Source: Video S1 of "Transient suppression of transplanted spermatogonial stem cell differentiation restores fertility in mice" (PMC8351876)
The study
The authors transplant donor spermatogonia, the sperm-forming stem and progenitor cells, into the seminiferous tubules of host mouse testes that lack germ cells, and follow the fate of individual donor cells and their descendants over time.

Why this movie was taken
Most of the study uses fixed tubules, so live imaging was added to watch individual donor cells directly, early after transplantation. Testicular cells from GFRα1-EGFP mouse pups (5-7 days old) were injected into the tubules of a 3-month-old Kit W/Wv host. GFP, shown here in grey levels (bright = signal), marks cells expressing GFRα1, a marker of undifferentiated spermatogonia. The testis of the anaesthetised host was imaged by epifluorescence from day 4 after transplantation, one frame every 30 min for about 2 days. Single panel; the printed clock is elapsed time as day:hour:minute (the first frame shows only 00:00). No scale bar is visible in the first and last frames.

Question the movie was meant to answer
How do individual GFP-positive donor cells behave in the host tubules over these two days?

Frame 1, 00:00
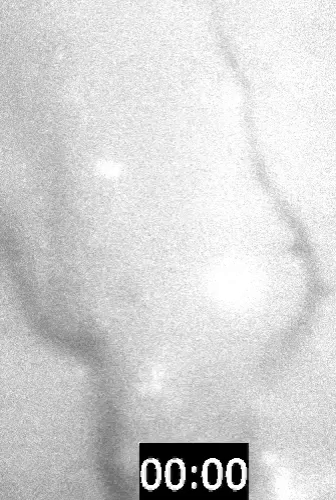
The host tubules offer donor spermatogonia a nearly empty niche. In Kit W/Wv mice, defective KIT signalling depletes the host's own germ cells, but the Sertoli cells remain and can support donor ones. Donor cells are injected into the lumen; in other work, those that colonise pass between Sertoli cells to reach the basement membrane over the following days. There, GFRα1 with its co-receptor RET senses GDNF, which favours the undifferentiated state. From there a cell could migrate, divide completely into two separate cells, divide incompletely into a bridged syncytium, differentiate and lose GFRα1, or die. Because EGFP outlasts its expression, fading would lag behind differentiation, whereas abrupt loss would fit death or departure from focus better.

At day 4, the surviving GFP-positive cells appear sparse. One compact, slightly elongated signal stands apart in the tissue between the two dark winding bands, probably a single donor cell or a tight pair. The bands are probably blood vessels along the tubule surface, absorbing light through haemoglobin. A much larger, saturated signal lies nearer one vessel and could be a cell cluster, an out-of-focus cell or autofluorescent material. Fainter patches lie farther along. One frame cannot show whether any of these cells is moving, dividing or attached to the basement membrane.

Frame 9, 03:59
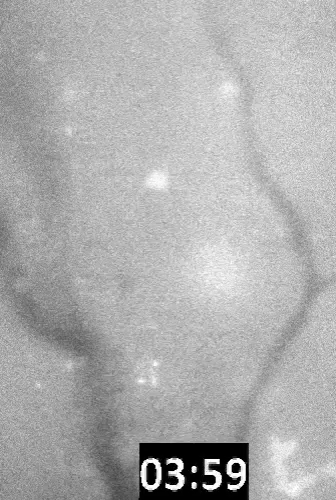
The isolated donor cell is migrating, so it survives and can move through its new niche. It crosses from near one vessel toward the other, covering roughly two of its own lengths in four hours. Most of that advance comes in the first three and a half hours, before its path bends along the tissue. The vessels and the neighbouring speckle cluster shift far less and not in its direction, which rules out tissue drift. Its outline changes from elongated to compact and angular, probably as an actin-driven edge extends and retracts, although protrusions are not resolved. It remains one signal, with no division visible.

In intact testes, GFRα1-positive spermatogonia also wander along the basement membrane, so this cell may already be there, but depth is unresolved.

The large signal stays put and appears diffuse, favouring an out-of-focus or autofluorescent source; its dimming accompanies a fall in background and need not mean GFP loss. The fixed speckles are probably autofluorescent granules or debris.

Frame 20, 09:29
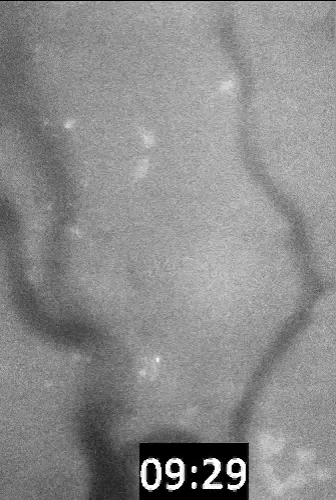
The donor cell has almost certainly divided, so it is proliferating as well as migrating. It rounds into a compact, bright body at 04:29-04:59, consistent with mitotic rounding. Half an hour later it is stretched and pinched, and by 05:59 two similar-sized, dimmer cells lie side by side in its place. A tight pair coming apart is possible, but the rounding just beforehand favours mitosis. The daughters' summed EGFP roughly matches the rounded cell's, so sharing of the protein explains their dimming, which is no evidence of lost GFRα1 expression.

The daughters do not separate steadily. They stay in contact for about three hours, look almost continuous at 08:29, then show a clear gap an hour later while the pair shifts about half a cell length along the tissue. Such movement could reflect a bridge left by incomplete cytokinesis, or two independent cells jostling. In intact testes almost all divisions of single GFRα1-positive cells are incomplete, 33 of 35 seen live (PMC4010676), which makes a bridged pair the likelier start here too. A thin bridge would not be resolved, so the gap does not prove complete division. Continued divergence would show that the cells are separate, by complete division or a later bridge break; sustained joint movement would favour a syncytium.

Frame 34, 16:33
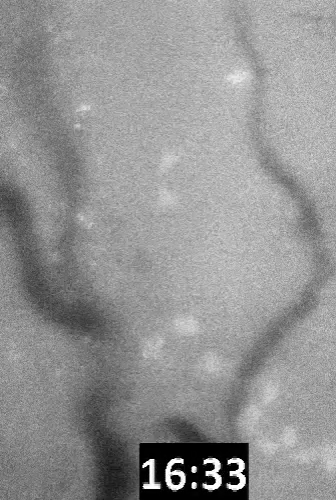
The two daughters stay together as a pair while migrating. They stretch apart to almost three cell lengths by 14:03, then close up within an hour, mainly because the trailing cell surges toward its sister. They hold about two cell lengths to 16:33, and both end farther along the tissue while the fixed speckles shift the other way. This repeated stretch and recoil favours a shared bridge, but two free cells that happen to follow each other remain possible.

A second donor clone also becomes apparent. A diffuse signal emerges beside the fixed speckle cluster from about 13:03, lengthens away from it, and by 16:03 has resolved into two similar cells, which sharpen to lie more than a cell length apart at 16:33. The cluster stays put, still fitting debris or autofluorescence. The cell probably came up from deeper or from beneath the cluster. It could have divided or been a pair that spread; no rounding is visible to settle this.

Across the far vessel, a GFP-positive group rearranges into a looser chain, so motility is not confined to one clone.

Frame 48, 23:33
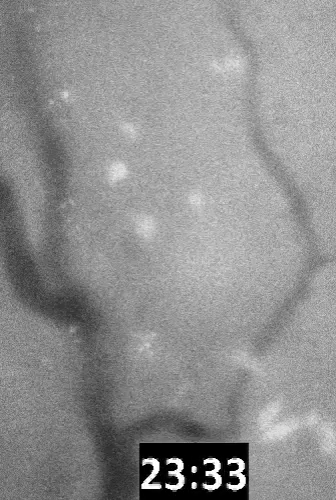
The first clone's sisters now part ways, so any bridge between them has probably broken, or their cytokinesis was complete. They stay within about three cell lengths of each other until 22:03. Then one heads toward each vessel, and by 23:33 they lie about five cell lengths apart, with no recoil. This weakens my earlier preference for a lasting bridge, but not for an initial one: in intact testes GFRα1-positive syncytia fragment nearly as often as they divide (PMC4010676).

The second clone splits faster. One cell travels several cell lengths up the tissue toward the first clone, stretching at 21:03 before a quick advance. The other reaches the far vessel by 17:33, rests there as a compact body until 18:33, then blurs within half an hour. The dark blood column becomes interrupted at that spot, and a faint signal lingers there, next to the tip of the group on the other side. The cell may therefore have changed depth or passed the vessel, and its loss as a discrete signal need not mean death.

A further cell emerges diffusely near the near vessel from about 19:33 and sharpens by 22:33, probably rising into focus. It ends as the brighter cell below the first clone's upper sister, so the four nearby cells are of mixed or unknown lineage.

Across the vessel, the group draws into a nearly continuous chain, possibly a syncytium, though crowded single cells would look alike. A separate small signal beside the upper far vessel lengthens into two or more bodies, which favours living cells.

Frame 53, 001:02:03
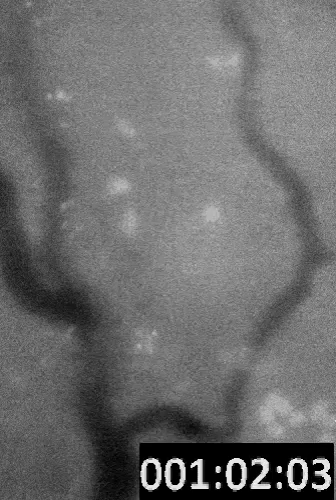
The first clone's sisters remain far apart, which strengthens the case that they are separate. Almost all the further divergence comes from the one nearer the far vessel. It advances mostly within the first hour, then slows and by 001:02:03 has become compact and round. That resembles the rounding before the earlier division, but a pause in migration looks the same until daughters appear. The other sister, the uppermost of the four cells, elongates but barely travels.

Meanwhile the cell that surfaced near the near vessel shifts along the tissue, and the second clone's migrant comes toward it, stretching lengthwise by 001:01:33. Their gap shrinks by over a third, to less than two cell lengths. The two entered view at different places, so cells that arrived separately can come to lie as close as a pair, and proximity is poor evidence of kinship or a bridge. Their true lineages are unknown.

Across the vessel, the group folds from a V into a curved, ring-like cluster of several bodies, with a weaker link to its neighbours. A bridged syncytium could fold this way, as could single cells regrouping. The final dimming affects the whole field, so it does not indicate GFRα1 loss.

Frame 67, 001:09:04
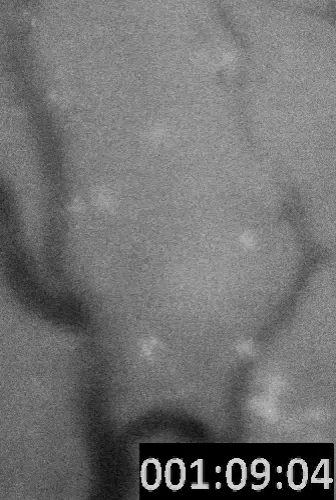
The first clone's rounded sister did not divide, so its rounding was more likely a migratory pause than mitosis. It elongates slightly at 001:03:03, advances about a cell length by 001:04:33, then creeps on toward the far vessel as a single cell. Its uppermost sister migrates too, by one to two cell lengths back across the tissue between about 001:03:03 and 001:05:33, before blurring late in the interval.

The two neighbouring cells by the near vessel change abruptly. Both blur and dim between 001:03:03 and 001:04:33, while granules along that vessel stay sharp. The one that surfaced there edges toward the vessel; the second clone's migrant is no longer discernible by about 001:07:03. EGFP has a half-life of 2-3 days (PMC4010676), so differentiation would not erase it so fast. The blurring favours movement out of the focal plane, perhaps deeper into the epithelium or with local tissue shift, though death could explain the lost cell.

Across the vessel, the ring opens into a curled chain, its tip reaching toward the gap in the vessel, then condenses by 001:08:03. At 001:09:04 a compact signal appears at that gap, where diffuse signal has lingered on and off since the second clone's other cell blurred there. It could be that cell returning to focus or one leaving the group. At the same moment the upper far vessel loses most of its dark contrast, probably because few red cells then fill it.

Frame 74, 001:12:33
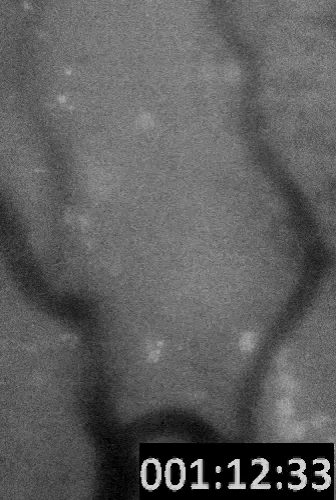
The far vessel becomes continuous and darker within an hour, probably as blood refills it, although tissue or focus shifts could contribute. The upper part of the near vessel pales while granules beside it sharpen, so no single uniform focal shift explains both.

The first clone's sister nearest the far vessel stays put until 001:09:34, then dims and is lost by 001:11:04. A faint spot later appears nearer the vessel, so it may have moved deeper or behind absorbing blood; death remains possible. The cell by the near vessel sharpens briefly, then blurs, better explained by depth than GFRα1 loss.

The other sister, the uppermost cell, survives. Its diffuse signal has stayed close to one place, and now sharpens into a slim, then rounded cell, so its earlier fading was a matter of depth. The second clone's lost migrant has not reappeared.

The compact cell at the former vessel gap remains separate and nearly still on the vessel's inner side, but whether it came from the group or from the second clone is unproven. The group itself uncoils into a beaded column along the vessel, compatible with a syncytium or aligned single cells.

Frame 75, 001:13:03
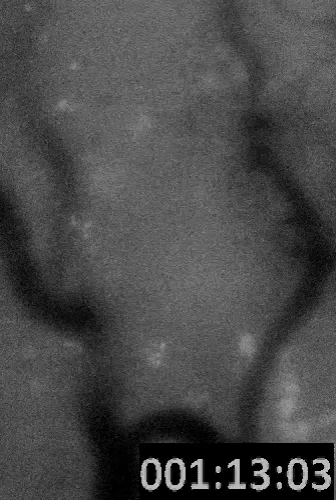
The donor cells barely change in this half hour, while the host's blood supply does. The far vessel, which had just become continuous, now has two dense, dark swellings along its middle stretch, with a thinner segment above them. Darkening also spreads into the tissue on both sides of it, by about a tenth or more relative to the tissue farther down. Red cells are probably pooling there through slowed flow or local constriction. The spread beyond the vessel's outline also allows some leakage of blood, filling of small side vessels, or a vessel shifting in depth. The whole field dims too, but that alone would not create such local patches, so the refilling I proposed earlier does not seem to have restored a uniform blood column.

The compact donor cell beside the lower part of this vessel stays in place as one slightly elongated body, with no division visible. The group across the vessel keeps its column arrangement, so its uncoiling has paused or is too slow to see here. The first clone's upper sister becomes less sharply outlined, but its contrast against the surrounding tissue is unchanged, so it shows no loss of EGFP.

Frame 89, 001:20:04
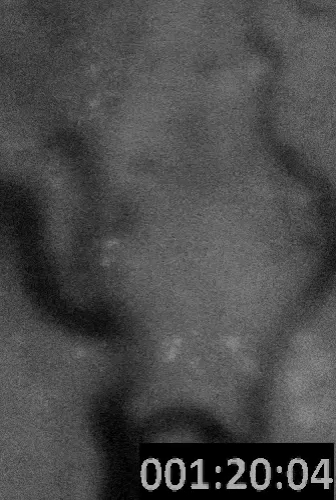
The donor cell beside the far vessel resumes migrating, so its stillness was a pause. By 001:14:04 it broadens across the tissue, and by 001:15:34 it has moved more than a cell length away from the vessel. The measure is its gap to the fixed granules, because the whole tissue drifts the opposite way. It then roughly holds that distance and stretches, ending as a small brighter body with a dim extension back toward the vessel. This is probably an elongating cell changing depth: at 001:19:04 it is diffuse while the granules are sharp. Two unresolved daughters are possible, but no clear rounding or separation supports division.

The group across the vessel blurs from a beaded column into broad patches, and the first clone's upper sister fades out by 001:19:04. Gradual defocus fits better than GFRα1 loss, and the tissue around that cell has also darkened, so less of its light may get out. Death of this single cell cannot be excluded.

The far vessel's swellings merge, then smooth out by 001:17:34, so any pooling inside it was temporary. The tissue beside it recovers later: on the vessel's inner side it is darkest near 001:17:34 and is still dimmer at 001:20:04. That fits absorbing blood spread outside the main vessel or in small branches, though a tissue shift could contribute.

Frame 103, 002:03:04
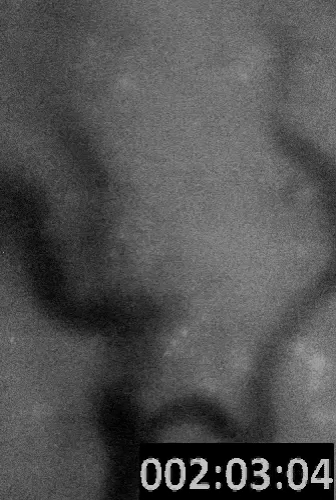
The group across the far vessel has kept its EGFP, which supports defocus as the reason it blurred earlier. Its broad patches sharpen into several discrete bodies between 001:23:34 and 002:02:04, then soften slightly. They remain clustered, with no clear division or dispersal, so a bridged syncytium and neighbouring single cells still look alike.

The donor cell inside that vessel pauses again. Its dim extension is hardly visible at 001:21:04, stretches out toward the vessel again half an hour later, and is gone by 001:22:34. That leaves one compact body, which fits a process being extended and withdrawn and weakens the possibility of two daughters. The cell then fades into a diffuse patch while keeping nearly the same distance from the granules. They partly resharpen after 002:00:34 but it does not, so the cell probably lies at another depth. GFP loss or death cannot be excluded.

A dark branch spreads inward from the near vessel's lower bend after 002:00:34, probably blood in a refilling or shifting vessel; leakage is less certain. Higher up, a small spot near the far vessel recurs in several frames from 002:01:04, and a fainter one lies toward the near vessel at 002:01:34 and 002:03:04. They could be parts of donor cells or granules and cannot be matched to a lost cell.

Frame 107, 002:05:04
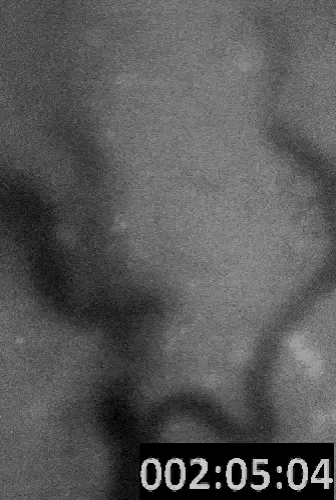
The group across the far vessel is still rearranging, and it stays EGFP-positive about two days into imaging. Its two brightest bodies, distinct at 002:03:04, come into line with a third just below them, and the space between them fills in. By 002:04:34 they form one bar slanting away from the vessel, while a fainter neighbour below stays apart. At 002:05:04 the bar still shows faint lobes, so its cells have probably come into closer contact while remaining separate bodies. A bridged chain could do this, but so could free cells, and slight defocus could hide a remaining gap. Fusion is not implied.

The donor cell inside that vessel reappears as a compact body at 002:04:34 in roughly its former place, then softens. It sharpens just as the fixed granules blur, so it probably lies at a different depth. If it is the same cell, this makes the death or EGFP loss I left open less likely. No division is visible.

The dark branch from the near vessel does not spread further, which fits blood confined in a vessel better than continuing leakage.

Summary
Donor spermatogonia colonise tubules that lack host germ cells but retain Sertoli cells. In other work, GDNF acting through GFRα1 and RET keeps such cells undifferentiated; here EGFP shows where GFRα1-expressing cells are, with a lag of days when expression stops. One isolated cell, present at 00:00, migrated by 03:59, rounded at 04:29–04:59 and almost certainly divided within the next hour. Its daughters travelled as a pair, stretching and recoiling within about three cell lengths of each other until about 22:03, then lay about five cell lengths apart by 23:33. From 13:03 other cells came into view, and by 16:03 one signal had resolved into two cells that later separated. Individual cells alternated between migration and pauses. Across the far vessel, a GFP-positive group persisted, reshaping from chain to ring-like cluster (001:02:03), column (001:12:33) and lobed bar (002:05:04). Several single cells faded or disappeared after 001:03:03, when depth and tissue position also changed; from 001:13:03, dark, probably blood-related patches spread beyond the far vessel. By the end, the group was the clearest surviving signal.

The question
The movie answers this partly. It clearly shows that GFP-positive donor cells migrate individually (00:00–03:59) and in stop-start fashion, and that groups continually rearrange (16:33–002:05:04). It supports one division (04:59 to 05:59), followed by separation of the daughters (22:03–23:33). That fits a bridge break or complete division; in intact testes incomplete division followed by fragmentation is the usual route (PMC4010676). It does not establish which cells form syncytia, because bridges are unresolved. It also cannot distinguish death from departure from focus; fast differentiation is unlikely because EGFP lasts for days. Cells lost around 001:07:03–001:11:04 remain ambiguous, the first clone's upper sister faded and returned by 001:12:33, and another lost signal apparently returned at 002:04:34. With few cells followed and lineages uncertain, fate frequencies cannot be estimated.

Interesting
1. The first clone's sisters stayed paired for about 16 hours before parting. This could mean breakage of a bridge or delayed abscission, giving two single cells from a transient pair. Only 2 of 35 divisions of single GFRα1-positive cells were complete in intact testes (PMC4010676), which favours breakage, but a transplant host may differ. Separation is fairly certain, its mechanism is not. Imaging a membrane or TEX14 reporter at higher resolution would test it.

2. Two cells that had come into view at different places, one near the near vessel and one from the second clone, approached to less than two cell lengths (23:33–001:02:03). If they are unrelated, grouping donor cells by proximity in fixed tubules could merge separate clones. The approach itself is clear; confidence that they are unrelated is moderate to low, because the first cell's origin was not seen. Transplanting mixed multicolour-labelled cells would measure such mixing.

3. The persistent group remained beside the far vessel, and another cell stayed on that vessel's inner side for many hours. In intact testes, most GFRα1-positive spermatogonia move within regions near vessels (PMC4010676), so colonising cells may respond to vascular or interstitial cues. Confidence is low: there are few cells, and other cells moved away. Labelling vessels and tracking cells in three dimensions, against randomised positions and after local vessel ablation, would test it.

